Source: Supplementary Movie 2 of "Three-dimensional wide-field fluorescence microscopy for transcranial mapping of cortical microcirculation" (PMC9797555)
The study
The authors build a wide-field fluorescence microscope that recovers depth from an astigmatic spot shape, and use it to image blood vessels and blood flow across the mouse cortex through the intact skull, in healthy mice and after acute ischemic stroke.

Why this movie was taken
It is part of the stroke experiment. In an anaesthetised C57BL/6J mouse with the scalp removed, a clot was made in the middle cerebral artery (MCA) of one hemisphere by injecting thrombin. The fluorescent dye Cy5.5 was then given intravenously and recorded with the multifocal illumination method. Single panel, seen from above, covering parts of both hemispheres; grey level is dye fluorescence, so brighter means more dye signal; depth is not colour-coded here. Yellow labels in the last frame mark branches of the anterior cerebral artery (ACA1–3), MCA branches (MCA1–3) and collateral vessels (Collateral1–3). The printed clock runs from 0.00 to 3.90 s over 40 frames, about 0.1 s apart; how time zero relates to the injection is not stated. Scale bar 1 mm.

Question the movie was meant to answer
After one MCA is blocked, when and where does injected dye appear in the cortical vessels of the two hemispheres?

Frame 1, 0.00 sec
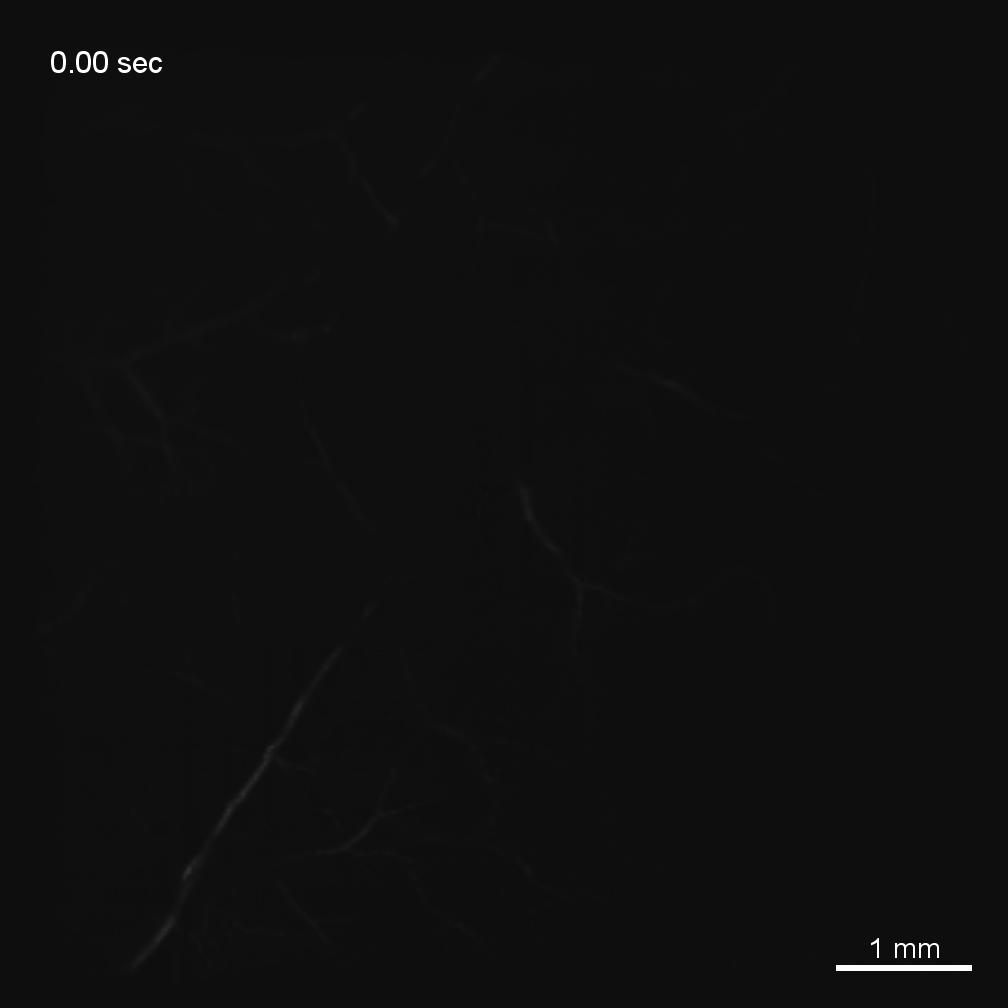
The system is the surface circulation of the mouse cortex, seen through the intact skull. Blood normally reaches each hemisphere through the MCA from the side and the ACA from near the midline. Their pial branches feed penetrating arterioles and capillaries, and blood then drains through cortical veins into the dural sinuses. Thin pial collaterals join the outer MCA and ACA branches. They carry little net flow in health, but when the MCA closes and pressure beyond it falls, they can carry ACA blood backwards into MCA branches. Here thrombin has already formed a clot in one MCA, and Cy5.5 carried in the plasma will report which vessels still receive fresh blood, how soon and by what route.

At clock zero very little dye is in the cortex: the vessels barely show until strongly brightened. Separate segments and branching trees carry faint signal, strongest in one long, nearly unbranched vessel, while the tissue between them shows no clear capillary blush. This fits dye just entering surface arteries, though residual dye cannot be excluded. One lateral territory holds only a few weak segments, among them a thin arch running out from a neighbouring branching tree. It may be the MCA-deprived side, and the arch a possible collateral route into it, but a single frame cannot separate blocked supply from later arrival or weaker detection there.

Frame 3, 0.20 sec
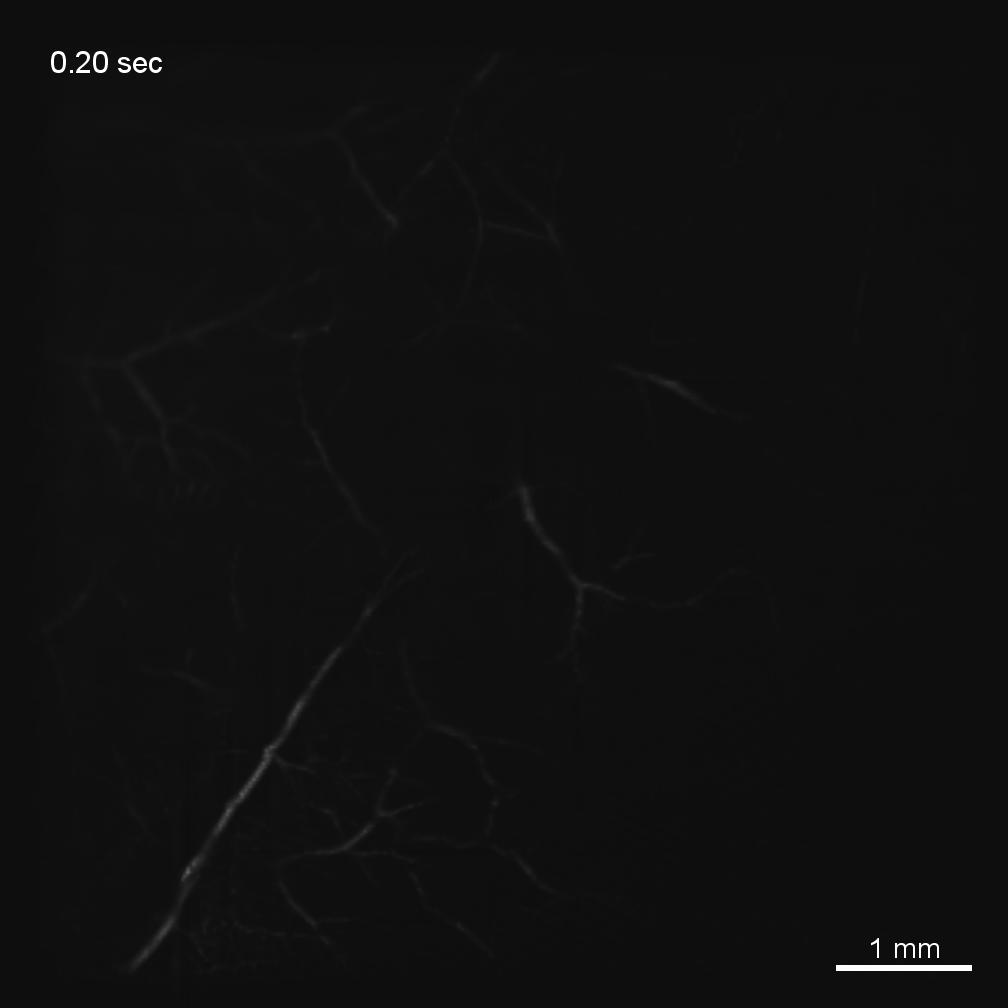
Fresh dye is now filling the surface arterial trees, and filling is uneven between territories. Over 0.2 s, perhaps one or two heartbeats, vessels already visible roughly double in signal or more, and fainter daughter branches join them. This steady rise makes leftover dye unlikely as the main source of signal. The long vessel brightens along its length, and its thin end extends into a fine fork, as expected if it is an artery carrying blood toward that end. Whether it belongs to the ACA or the MCA is not settled by its shape. Fine side branches beside it also become detectable.

Across the midline, two vessels brighten most in their medial portions and taper or branch laterally, which suggests ACA supply running outward. One of them continues without a break into a thin arch that turns down into the poorly filled lateral territory. If that territory lies downstream of the clot, this is probably a pial collateral already carrying ACA blood toward it. Otherwise the territory gains only faint, fragmentary segments, although late arrival or weak detection remains possible, and there is still no clear capillary blush.

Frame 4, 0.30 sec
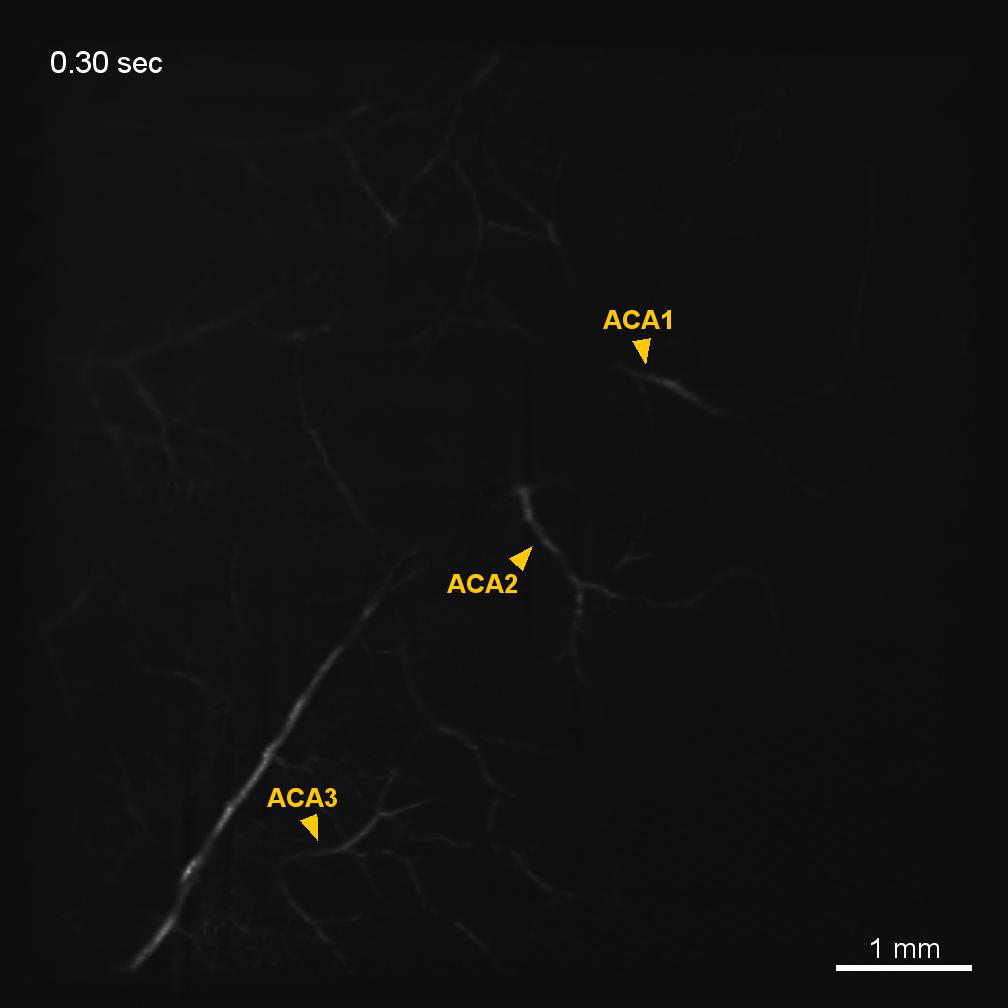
ACA blood is now reaching well into the hemisphere that seems short of MCA supply. The authors' labels confirm ACA1 and ACA2 as the two trees suspected earlier. Their stems brighten by about half in 0.1 s, and their thin lateral ends become easier to follow. Beyond ACA2, dye fills the arch and the limb below it as far as a sharp bend, so this collateral route carries ACA blood early. ACA1 gives two daughters. One now appears to link with a long, weakly filled lateral segment that looked isolated before, and the other runs outward as a faint thread. Pressure beyond the clot is probably low enough to draw ACA blood outward, although the signals are weak and flow direction is not measured. Cortex lateral to the sharp bend remains nearly empty.

The ACA1–3 stems line up obliquely, roughly parallel to the long vessel, so that vessel probably runs close to the midline and may be an ACA trunk. A fine loop now appears to join it to a neighbouring tree on the ACA3 side. If it is a true junction rather than an overlap, the long vessel may be an artery feeding that tree.

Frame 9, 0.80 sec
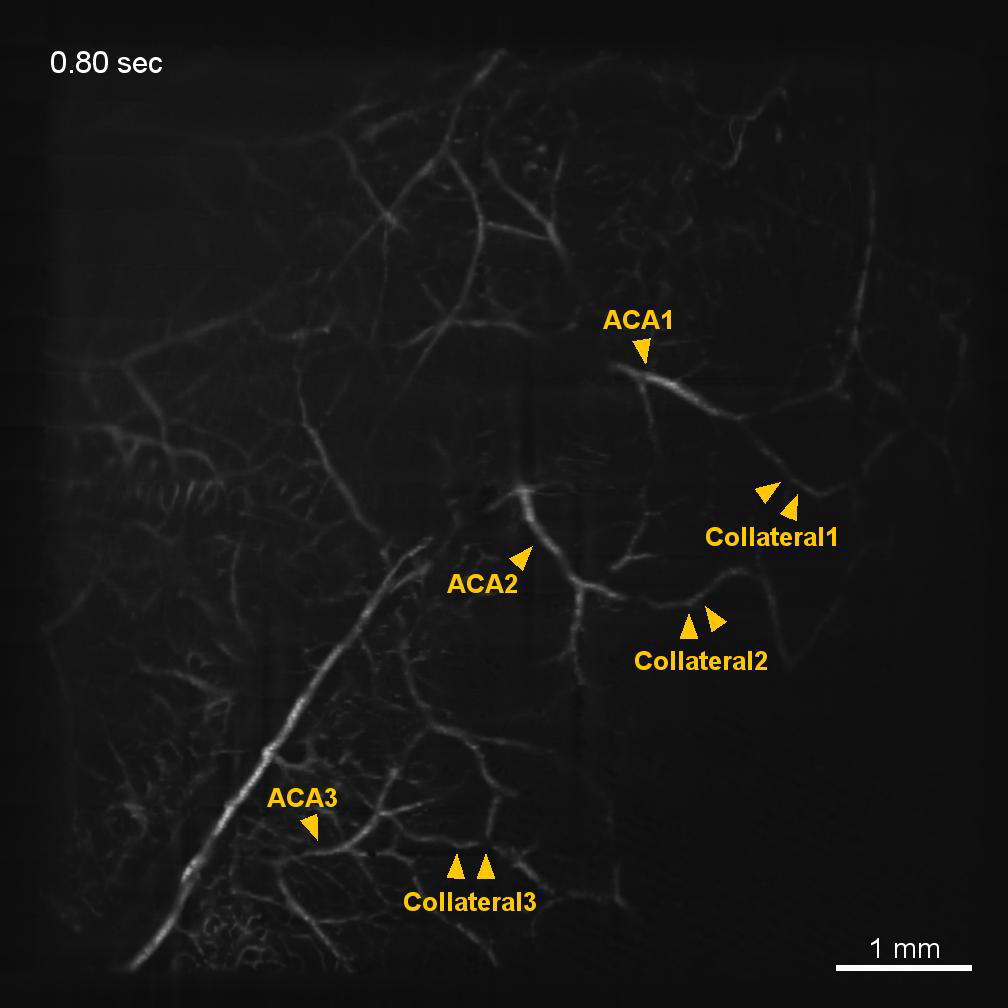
ACA blood is crossing the pial collaterals into the MCA-deprived territory. Collateral1–3 mark bridges beyond ACA1, ACA2 and ACA3, so the early routes suspected beyond ACA1 and ACA2 are ones the authors also identify. Since 0.30 s they have brightened about fourfold. Beyond Collateral2 the order is clear: dye had reached the sharp bend by about 0.3 s, and between about 0.4 and 0.8 s a weak limb fills onward from it. Beyond Collateral3, the outer end and a short limb turning off it fill over the same time. This medial-to-lateral order fits dye passing from ACA into outer MCA branches and running backwards toward the clot, as measured directly in rats after distal MCA occlusion [PMC7067739]. The long lateral segment beyond ACA1 is now joined continuously to its medial daughter, with fainter side branches following, but it brightens along its whole length together, so direction there is unresolved. Dye arrival alone does not measure how much flow is delivered.

Between ACA2 and ACA3's outer branches, the lateral cortex stays almost empty, so rescue is patchy. In contrast, fine twigs and loops appear between arteries across the opposite hemisphere and around ACA3, probably as dye enters smaller pial vessels and arterioles. No clear venous drainage is evident yet.

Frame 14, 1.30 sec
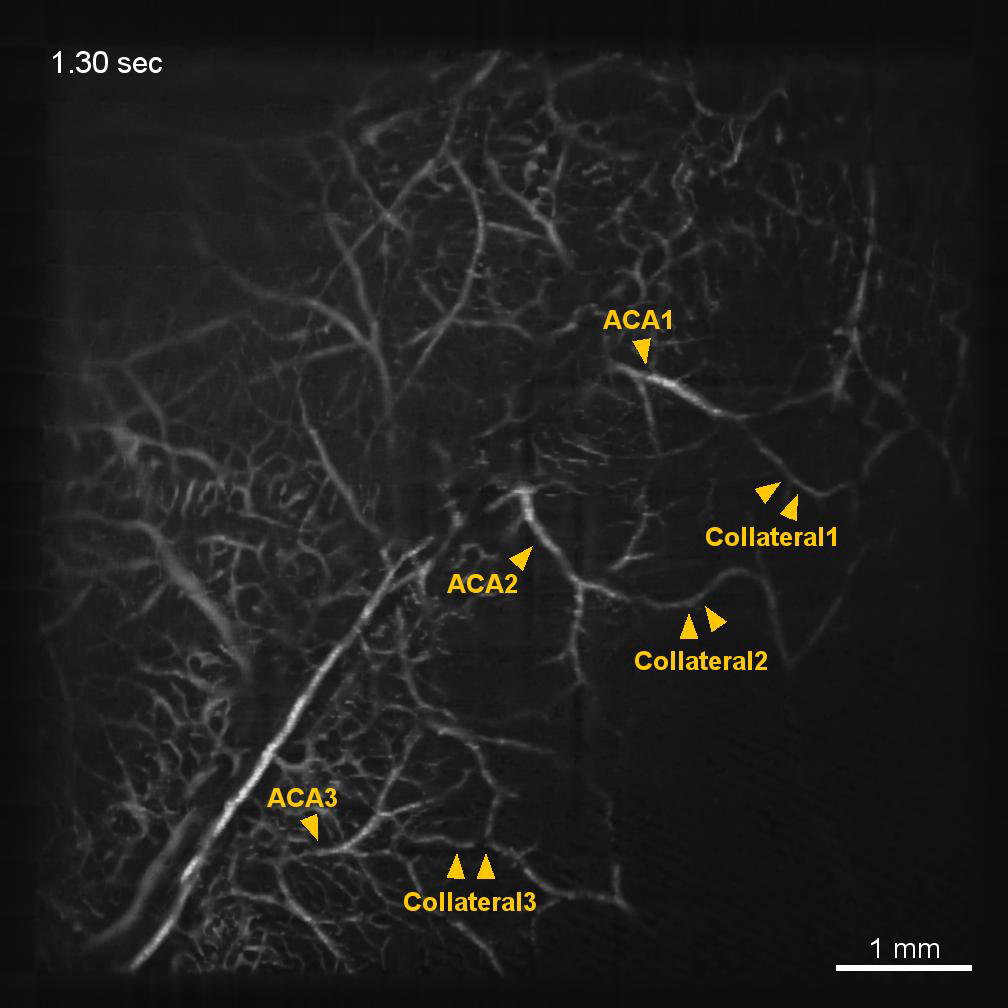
Blood on the better-supplied side is now reaching the veins while the MCA-deprived territory is still filling through collaterals. First the fine network thickens across the opposite hemisphere and around ACA3, then from about 1.0–1.1 s broad, soft-edged vessels brighten there and run toward the midline. Another appears alongside the long artery. Their late filling, after the arteries and small vessels, marks them as probable draining veins; the one along the artery may be the sagittal sinus or a tributary. Dye thus crosses from surface arteries to veins in roughly a second here, though time zero is not the true arrival time.

Across the midline, the arteries are still receiving more dye: the ACA1 and ACA2 stems brighten by about 60% over this half-second, and fine vessels fill around and beyond ACA1. The limb past Collateral2's bend and the outer end of Collateral3 more than double, so retrograde filling continues. Yet the lateral cortex between them gains neither a fine network nor a vein, suggesting delayed or insufficient collateral supply, with weaker detection there still possible.

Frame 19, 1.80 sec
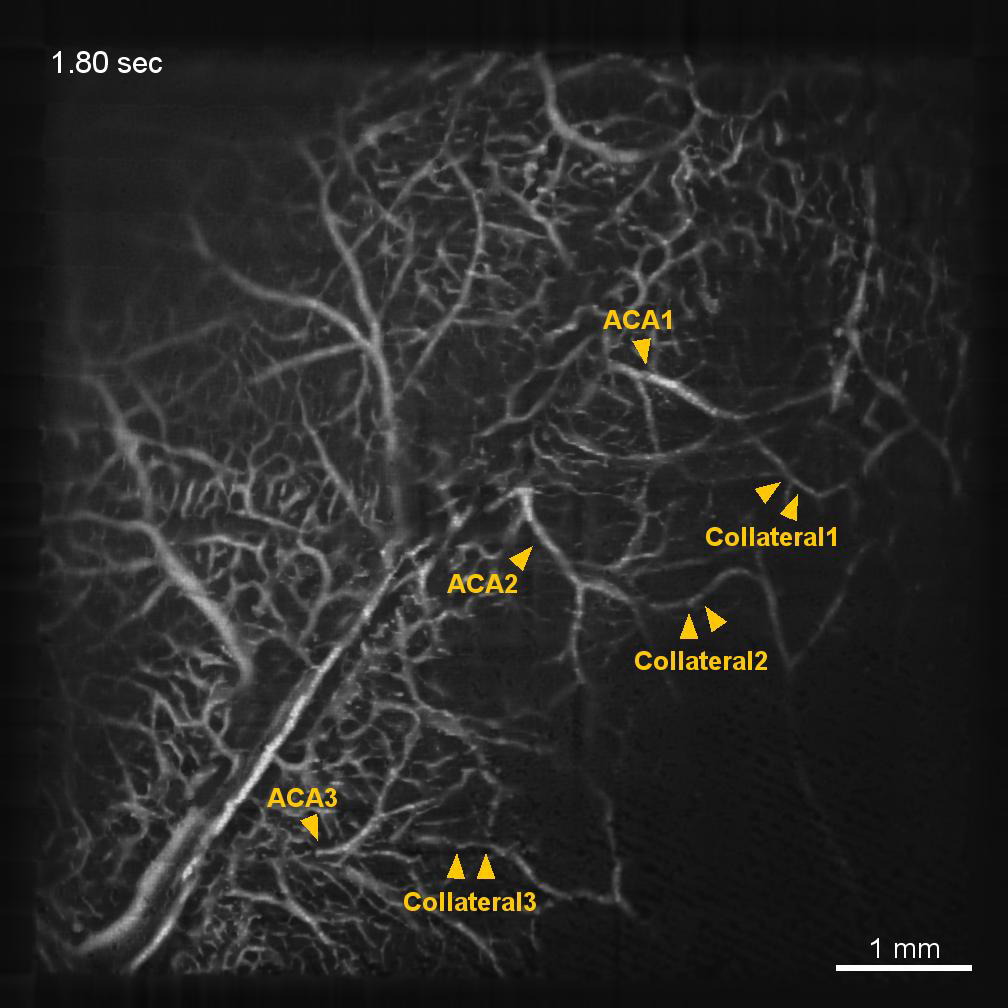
Dye is now moving from the small vessels into the veins on the better-supplied side, while on the stroke side ACA blood pushes deeper into the MCA tree. In the opposite hemisphere the veins converging on the midline roughly double in signal and their tributaries join up. The broad vessel beside the long artery also fills strongly, first along its opposite-hemisphere edge, supporting a sinus or large vein. The arteries gain less: the ACA stems by about a fifth to a quarter and the long artery by only a few per cent.

Beyond Collateral2, a faint vessel now continues laterally from what I called a sharp bend, so that bend is better read as a branch point. Dye probably runs backward down one MCA branch to this fork, then both up the sister branch in the normal direction and down the parent trunk toward the clot.

The fine network thickens near ACA1 and also spreads around the long lateral segment beyond it, so this collateral-fed field is being perfused. Faint vessels along the medial parts of ACA1 and ACA2 may be early veins. The lateral cortex around the new trunk still shows no fine network: a surface artery has filled there without detectable dye in the small vessels it should feed.

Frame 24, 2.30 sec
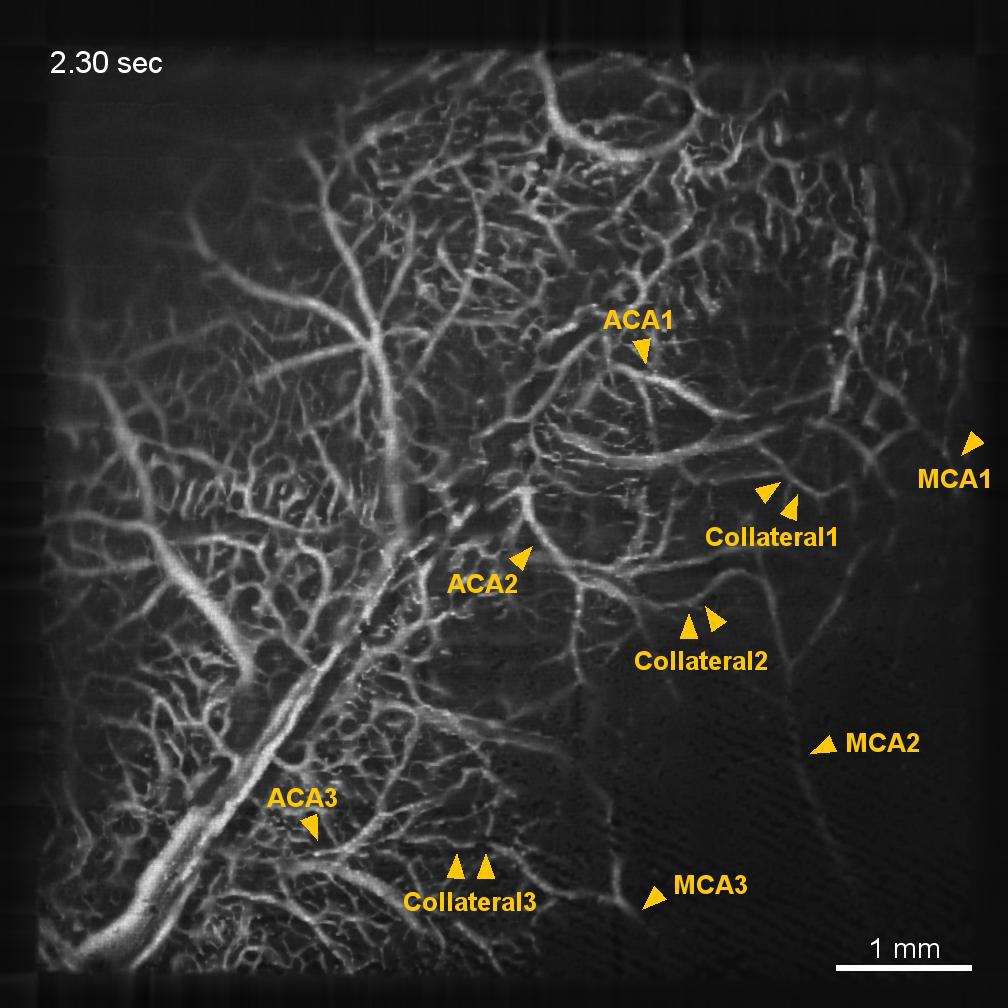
Venous drainage is now established on the stroke side too, but only in the strip of cortex that ACA blood can reach. The probable early veins medial to ACA1 and ACA2 broaden and brighten steadily. One extends laterally beneath ACA1 toward the edge of the collateral zone, another runs in just medial to Collateral2, and similar vessels strengthen around ACA3. Several of these become clear roughly 0.5–1 s later than the first opposite-side veins, although the ACA stems filled early. That suggests slower small-vessel transit here, perhaps because collaterals divert blood and lower local pressure, though longer drainage paths could contribute.

The authors' MCA1–3 labels name the vessels beyond Collateral1–3 as MCA branches, supporting backward filling from ACA. The MCA2 trunk is still filling: its part nearest the fork brightens by more than half, while its far lateral part gains little, as expected if dye advances slowly from the fork toward the clot. A single thin side branch just beyond the fork becomes faintly visible, but no fine network or vein appears around the trunk or lateral to MCA3. Dye has entered these surface arteries without a detectable onward passage through the cortex they supply, consistent with weak perfusion, although poor detection remains possible.

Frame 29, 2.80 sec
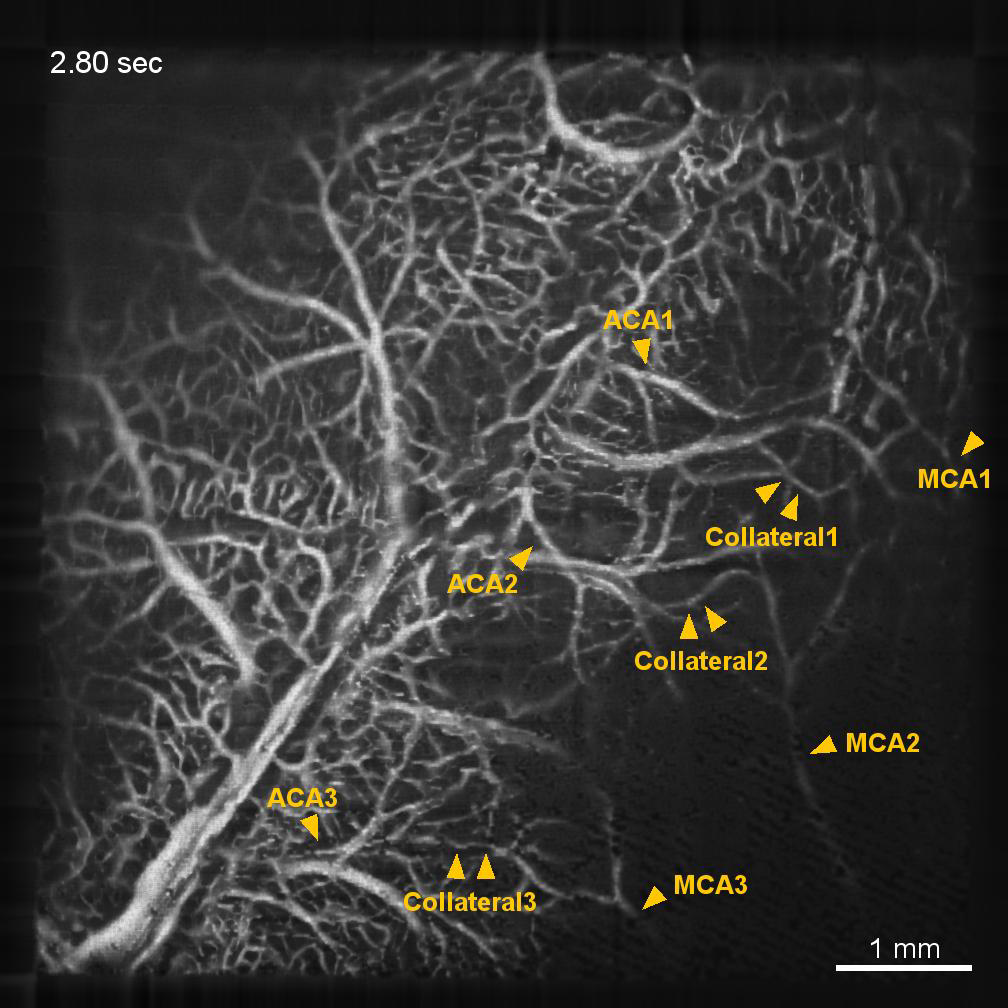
Venous drainage from the collateral-fed cortex is now consolidating, while collateral blood keeps filling MCA2 inside the core. The vein beneath ACA1 brightens by about 40% and becomes continuous with a lateral segment near MCA1, so dye is leaving cortex at the outer edge of the collateral zone. The vein just medial to Collateral2 also becomes traceable past the ACA2 stem toward the midline, the direction expected for drainage, while the ACA stems themselves change little.

Along the midline, the broad channel fills further and the darker strip within it fills in. Its opposite-side edge is already near its maximum, whereas the edge facing the stroke side is still rising. This would fit laminar streams in the sinus: early dyed blood from the better-supplied side ran beside clearer blood, and later-draining cortex is now adding dye. The source of each stream is not traced, and overlapping vessels could look similar.

The MCA2 trunk gains a further two-thirds in contrast along both its near and far parts, while MCA3 levels off. The thin side branch near MCA2's fork strengthens, and a faint, broad vessel begins to show between the vein at Collateral2 and the fork. Otherwise the cortex between MCA2 and MCA3 still shows neither fine network nor vein, so dye reaches its surface arteries but any passage beyond them is slow or very weak.

